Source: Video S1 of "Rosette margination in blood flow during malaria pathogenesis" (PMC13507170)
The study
The authors combine two-dimensional computer simulations with flow chamber experiments to ask where in a channel red blood cells infected with the malaria parasite Plasmodium falciparum travel, alone or as rosettes. A rosette is defined as one infected red cell firmly bound to two or more healthy red cells. The parasite strain used is a rosetting one, grown in human HbA red cells.

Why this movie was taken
It is an experimental recording at low flow rate, cited with the still image introducing rosettes. It appears to be a single label-free, greyscale view (brightfield was used for low hematocrit) through a circular field. The flow assay used a straight channel 17 mm long, 1 mm wide and 0.1 mm high, an inverted microscope at 63x and a high-speed camera (250-1000 frames per second). The exact flow rate, hematocrit, focal height, frame interval and scale of this clip are not stated; no clock or scale bar is visible in the first and last frames.

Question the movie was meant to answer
What do the red cells, and any groups of them, look like and how do they move in slow flow?

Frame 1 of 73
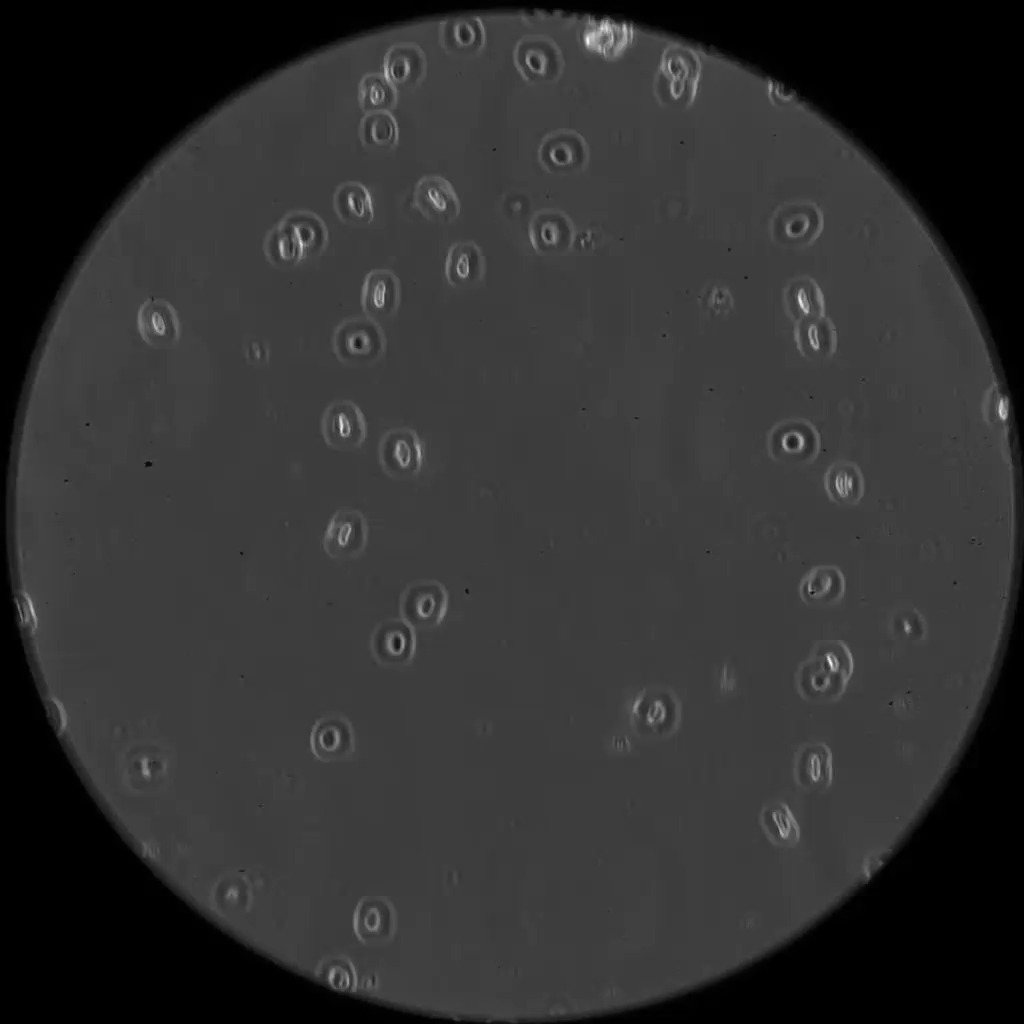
This is a dilute suspension of human red cells carried in plasma-like fluid through a shallow channel, some of them probably infected with a rosetting strain of *Plasmodium falciparum*. A healthy red cell is a soft biconcave disc; in shear it tumbles, rolls or deforms, and hydrodynamic lift moves it away from the walls. From other work, a maturing parasite stiffens its host cell and exports PfEMP1 to the surface, where it can bind receptors such as CR1, heparan sulfate or blood-group sugars on uninfected cells and hold them in a rosette. Because rosettes are larger and stiffer than single cells, they may travel at a different position across the channel, which affects whether they reach the vessel wall and adhere.

Here most cells are single and well separated, so collisions should be rare. Some show the central dimple face-on while others are narrow and tilted, as expected for discs free to reorient with little deformation. A few pairs touch or overlap, but may simply lie at different depths. The compact, bright clump at the upper edge is the best rosette candidate, though its cells cannot be resolved. Infection is not identifiable without a label, and one frame cannot show flow direction or firm binding.

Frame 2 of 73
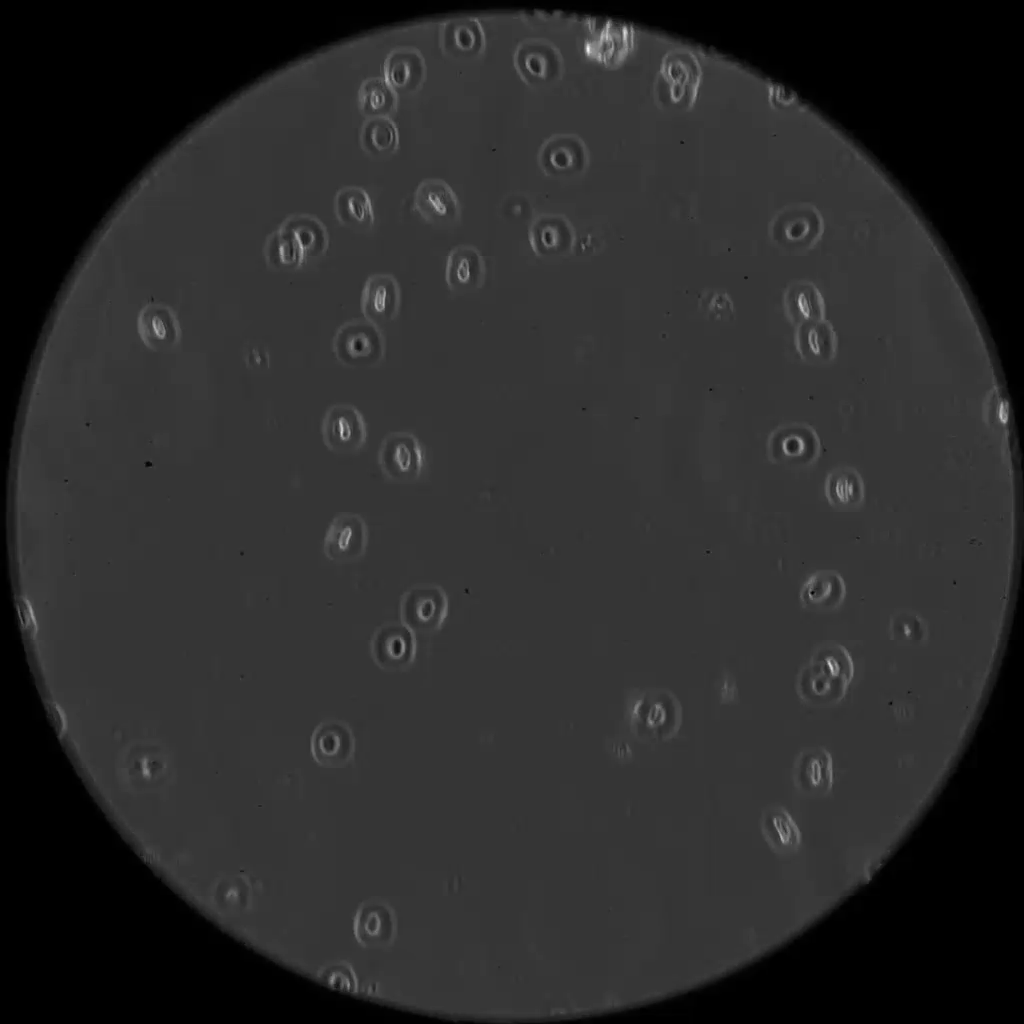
The suspended red cells are drifting together with the flow, which now gives the flow direction: they move away from the edge where the bright clump sits and toward the opposite side. Most advance only about a tenth of a cell width, while the fixed dark specks stay put, so the cells are moving rather than the field. The clump moves the same way and shows slightly more of itself, so it is carried along rather than stuck at the field edge.

Single cells keep their tilt and outline, as expected when so short a step gives shear little time to turn or deform them. A couple of blurred cells downstream barely move. They may be close to a wall, where fluid is slowest, or attached to it, but one step cannot decide. Touching pairs keep their spacing, which fits either adhesion or neighbours sharing a similar flow speed, so binding remains untested.

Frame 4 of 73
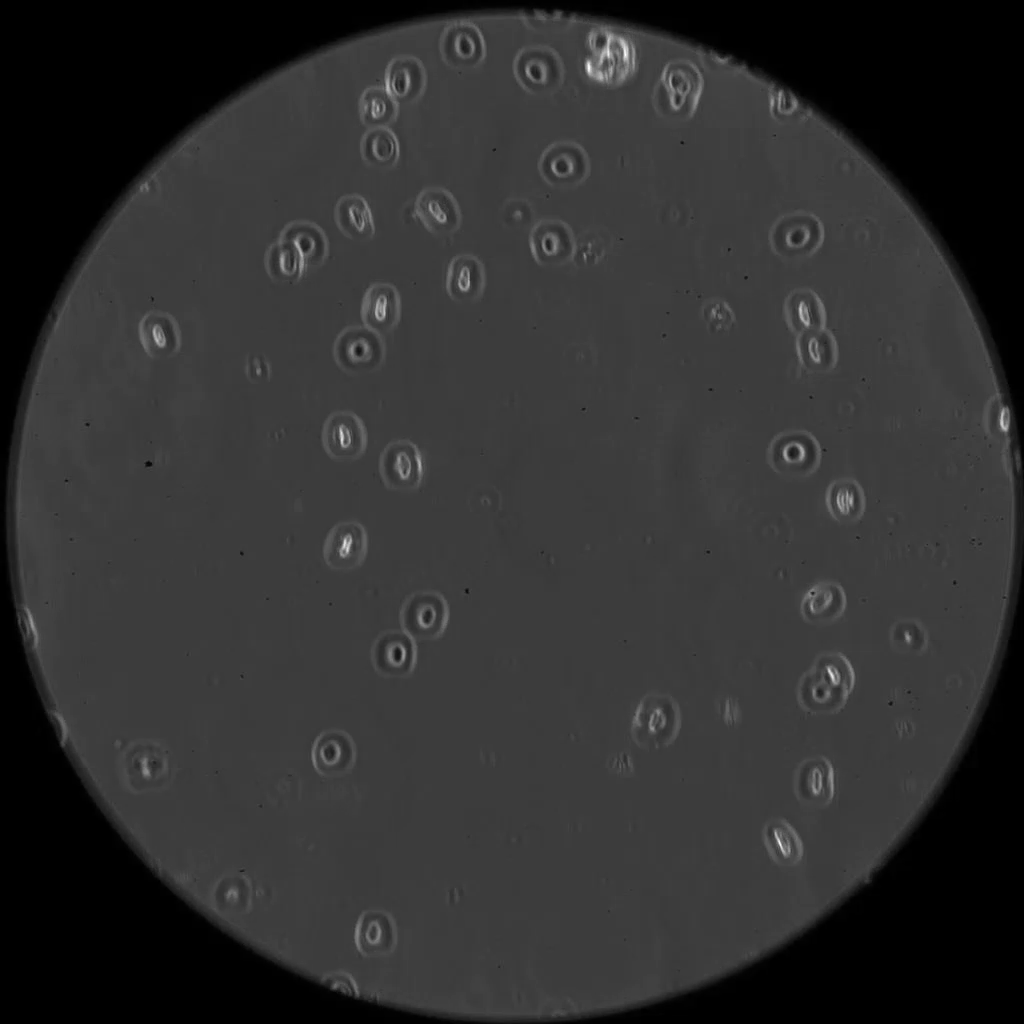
The red cells are now sorting by speed, which probably reflects how deep each one rides in the channel's flow profile: slow at the walls, faster toward mid-height. Most single cells advance about a fifth of their width, while the bright clump covers roughly twice that distance and has come almost fully into view. It therefore probably travels farther from the wall than its neighbours. A dimpled cell now shows at its upstream edge, so the clump contains or overlaps at least one recognizable red cell; whether an infected cell holds it together remains unknown.

Face-on discs tend to lag behind tilted ones, perhaps because they lie flatter and closer to a wall. In the overlapping pair toward the left, the lower cell moves ahead of its partner, which argues for different depths rather than firm binding and revises my earlier view that pairs kept their spacing. The two blurred downstream cells still hardly move, strengthening the case for wall contact or attachment.

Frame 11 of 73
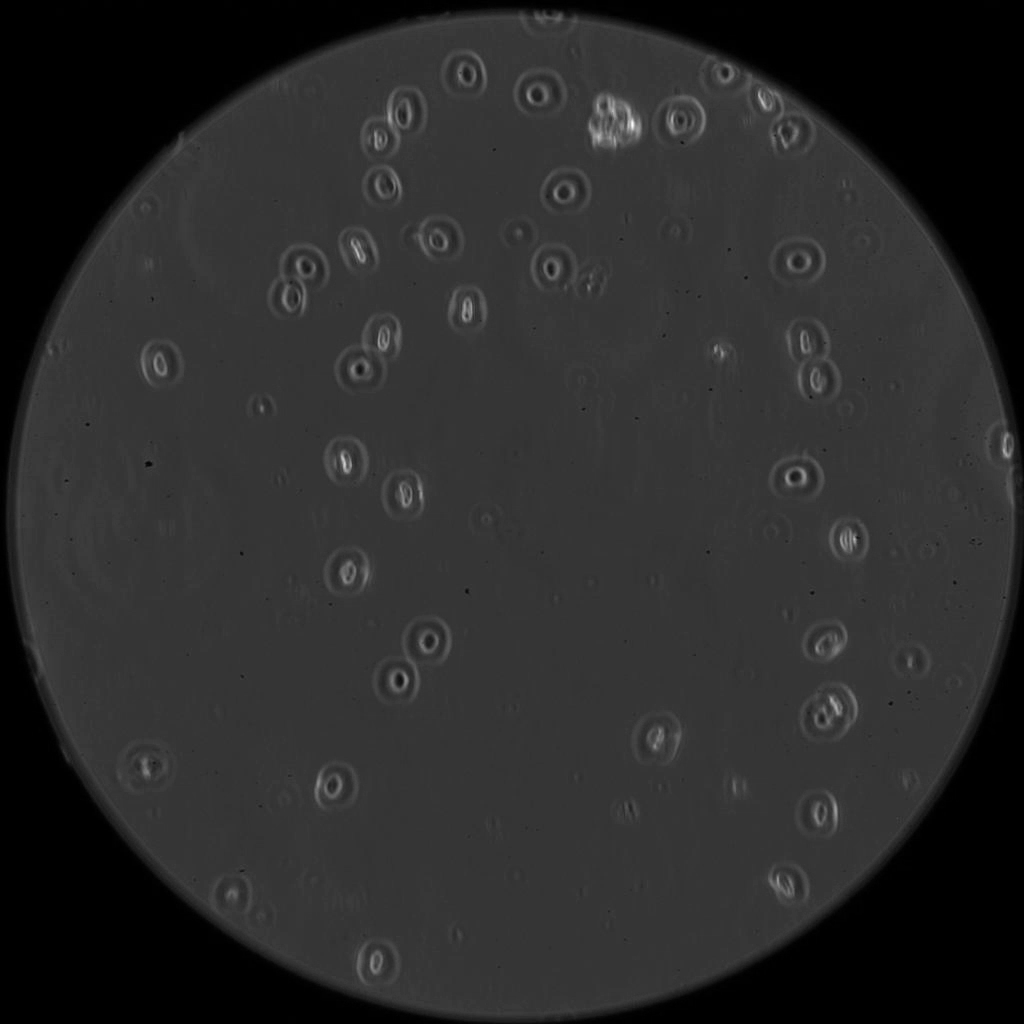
The clump is now behaving as one body: it turns as it is carried, yet its cells stay together. Over this interval it covers about two and a half times the distance of the face-on discs, still the fastest of the cells. The dimpled cell keeps its place at the upstream edge while it foreshortens against tightly packed lobes. Holding together while turning supports adhesion, and so a rosette, over chance overlap, although without a parasite label an ordinary aggregate remains possible. Its speed probably places it farther from the wall than the discs.

Shear also slides cells over one another. Beside the clump, the upstream cell of an overlapping pair gains on its slower partner until their centres coincide and the two look like a single disc. A slow cell downstream narrows and then broadens again, which fits tumbling in the steep shear near a wall. Tilted cells still outrun face-on discs. The left-hand pair has slid largely apart, confirming that it was not firmly bound, while two other pairs keep their spacing and remain ambiguous. The two blurred downstream cells have not moved at all, so attachment to a wall is now the likelier explanation.

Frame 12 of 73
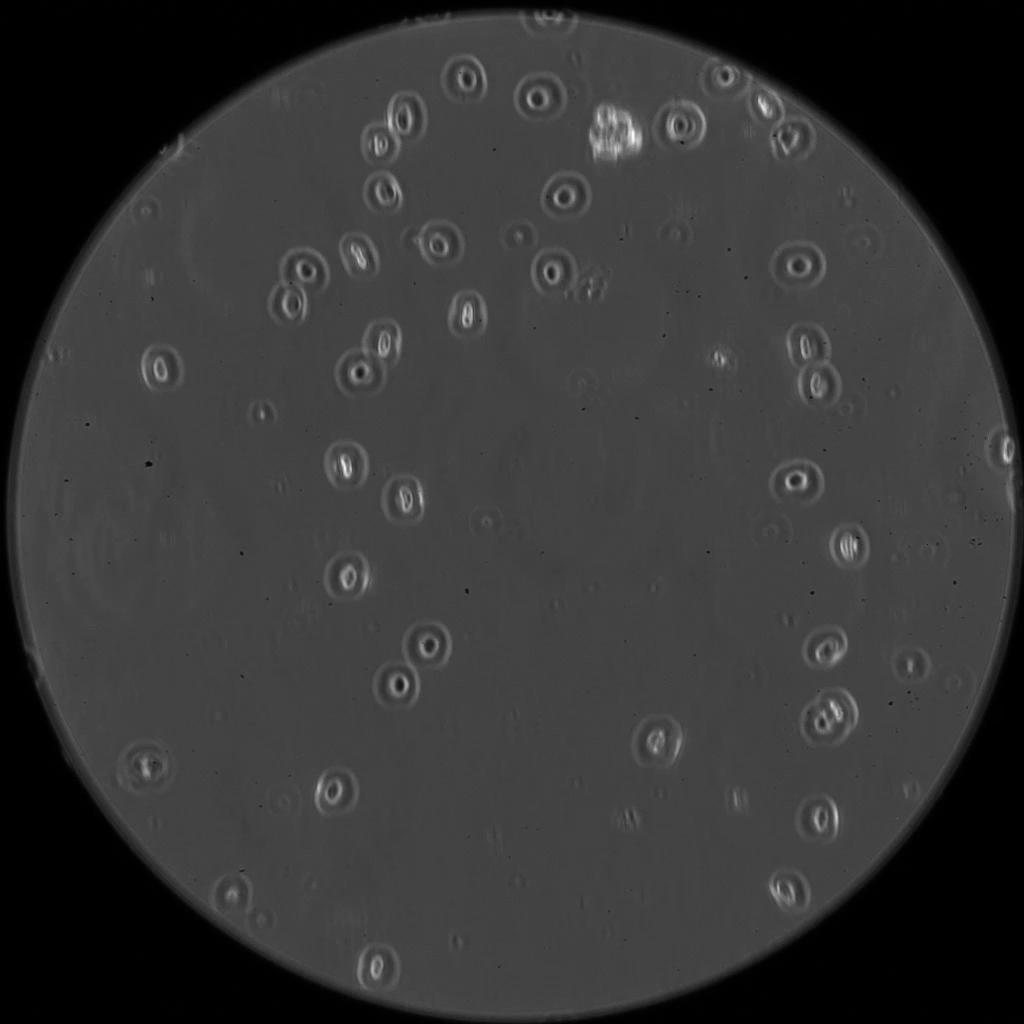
The flow is simply carrying the suspension one short step further, and the sorting by speed holds. The clump advances roughly twice as far as the face-on discs, with most tilted cells in between. A few faint, small particles, perhaps platelets or cell fragments, move at mixed speeds, some of them at least as fast as the clump. Its speed therefore needs no special property of a rosette: it is probably just carried in faster fluid away from the walls.

The clump stays compact while its lobes rearrange slightly and its outline becomes squarer, which fits continued rotation of a cohesive aggregate. One step cannot separate rotation from small shifts of cells within it, and infection remains unproven.

Single cells largely keep their orientation, so tumbling at this flow rate is slow compared with one frame. The touching pair on the right keeps its spacing, still without proving adhesion, and the two blurred downstream cells remain in place, consistent with attachment to a wall.

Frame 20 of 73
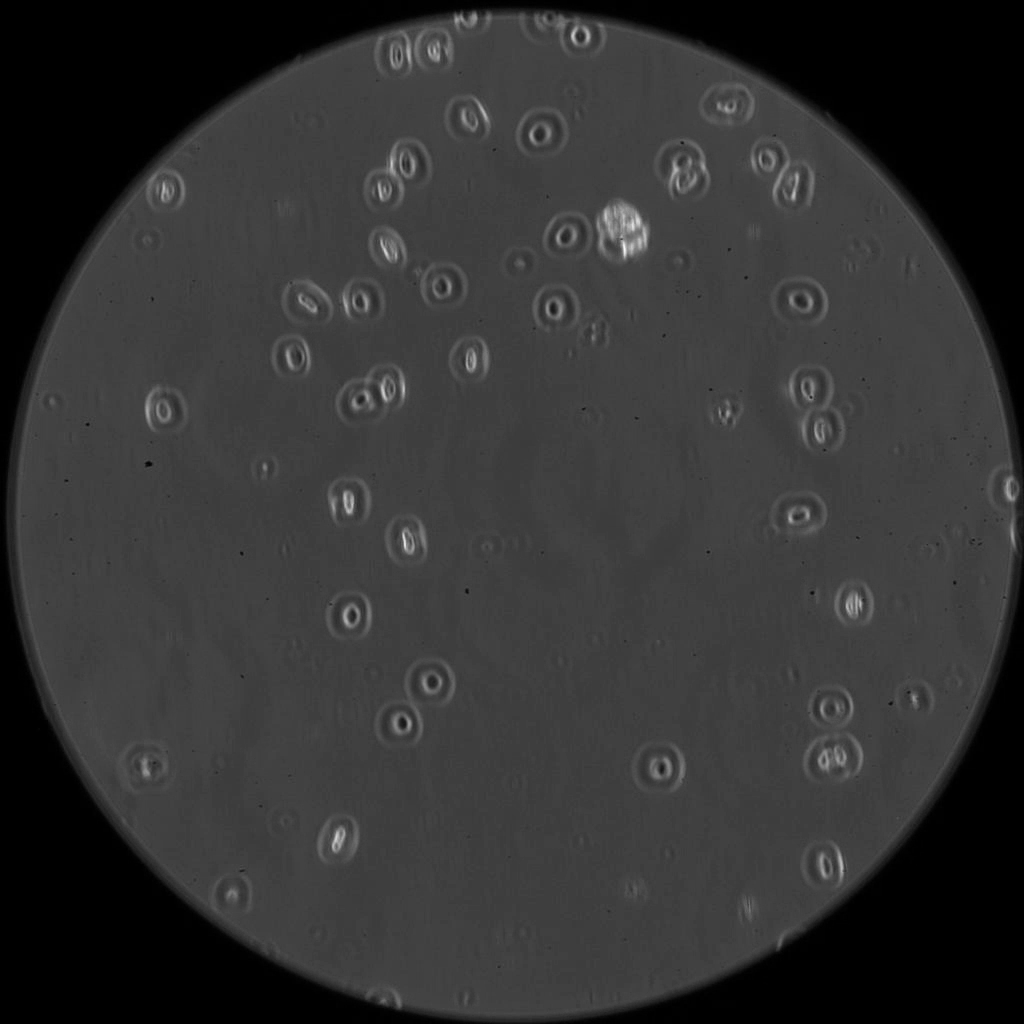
Flow is separating cells that merely overlapped, while the bright clump stays together. The clump travels about two and a half times as far as the face-on discs and turns as it goes, its surface lobes giving way to a rounder outline with a ring-like cell at the downstream edge. It draws level with a neighbouring disc and passes beside it without slowing or dragging it. The speed difference fits different distances from the wall, but the cells lie side by side, so this is no test of capture.

Upstream, the cell that had been riding over its slower partner now emerges ahead of it, so that pair was an overtaking. The left-hand pair separates further. Several other pairs keep their spacing, so they may be bound or simply share a speed.

A slow disc on the right flattens along the flow, becomes a short bar across it around frame 17 and reopens within about eight frames, a clear end-over-end tumble in near-wall shear. The two blurred downstream cells remain fixed, still consistent with wall attachment.

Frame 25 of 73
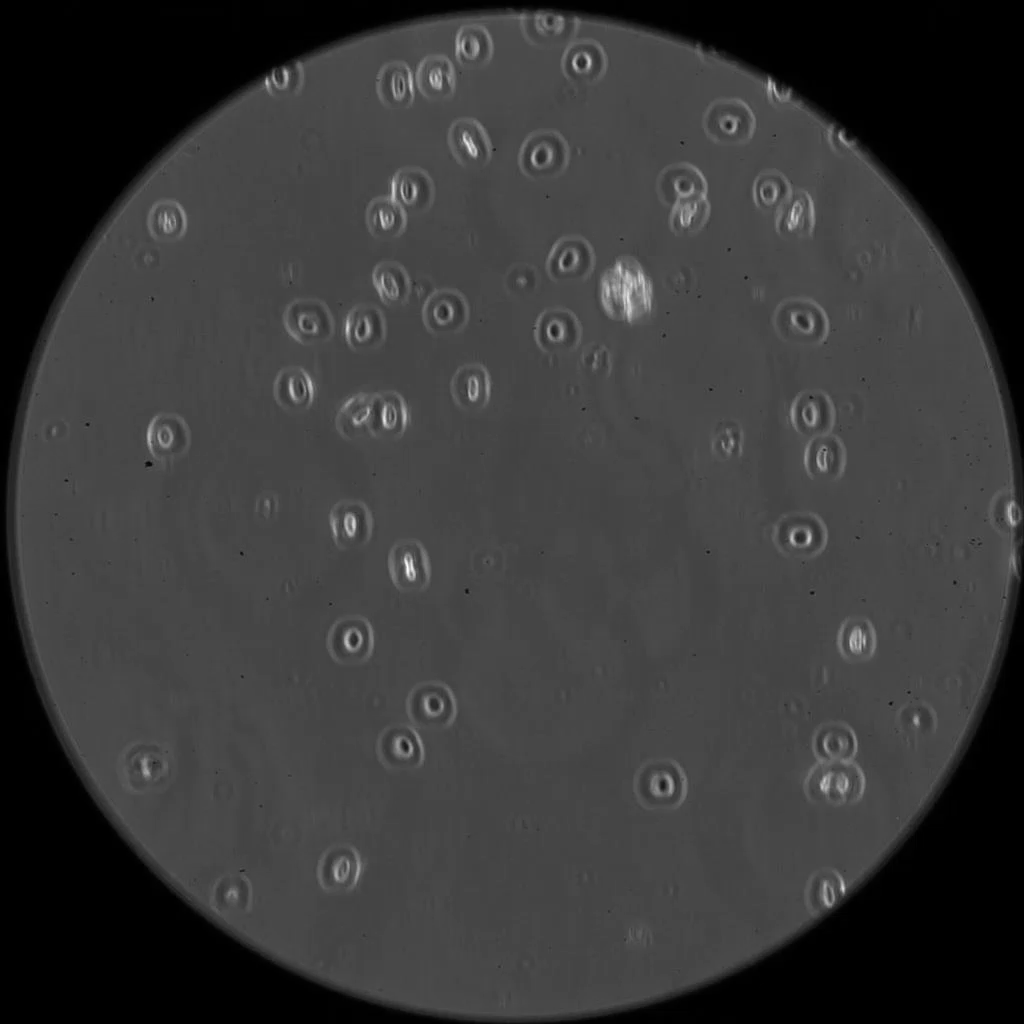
The flow carries the clump past the neighbouring disc: the disc advances at the same pace as other face-on discs, while the clump covers about two and a half times that distance. The clump slips by alongside rather than over it, so the difference in speed supports travel at different distances from the wall but says nothing about capture. It keeps turning as one body: the ring-like cell at its downstream edge is lost among bright, tightly packed lobes and its outline lengthens along the flow. Its cohesion still favours adhesion, but does not show that an infected cell is the hub.

Shear is pulling apart the overlapping pair upstream, whose leading cell gains on its partner, so at least this pair was not firmly bound. Elsewhere, a tilted cell draws level with a slow disc that turns from face-on to oblique, and a single cell closes on a slower doublet. Such contacts probably reflect overtaking rather than new bonds.

Several slow cells reorient from narrow to open profiles, consistent with tumbling in near-wall shear. The two blurred downstream cells remain fixed.

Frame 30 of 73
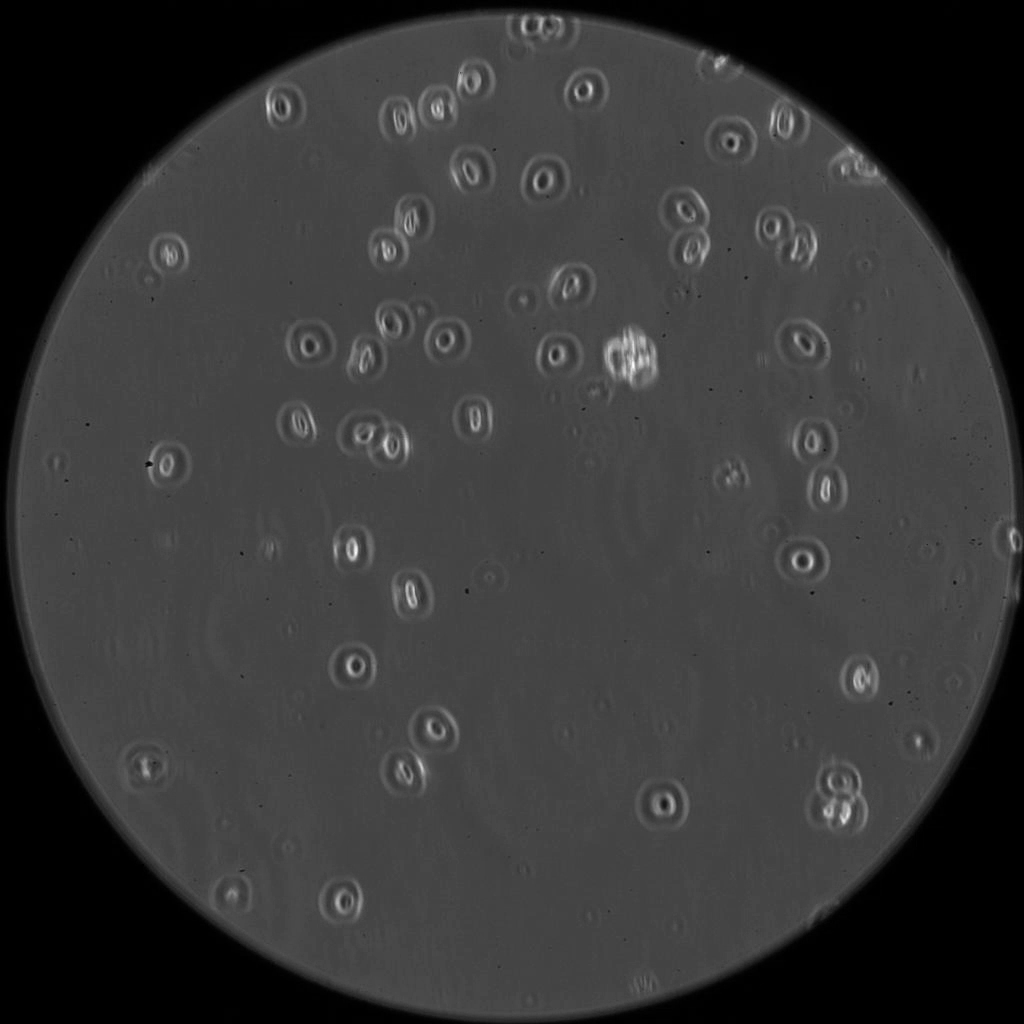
The flow carries the clump level with a second neighbouring disc, well to one side, and passes it without contact. The clump covers roughly two and a half to three times the disc's distance, while the disc keeps the pace of other face-on cells and neither is deflected. Both discs therefore show only that slow and fast cells ride at different distances from the wall. Meanwhile the clump's lengthened outline becomes squarer and more lobed, with curved cell edges reappearing. Its cells do not separate, which fits continued turning of an adherent aggregate.

Small particles move at mixed speeds, and one just ahead of the clump is being overtaken, so they are probably spread through the flow's depth.

Shear keeps separating the upstream pair and makes another overlapping pair slip. Elsewhere, the single cell catches up with its doublet and now overlaps it, but only shared motion would suggest binding. A narrow upstream cell opens, consistent with tumbling. The two blurred cells stay fixed.

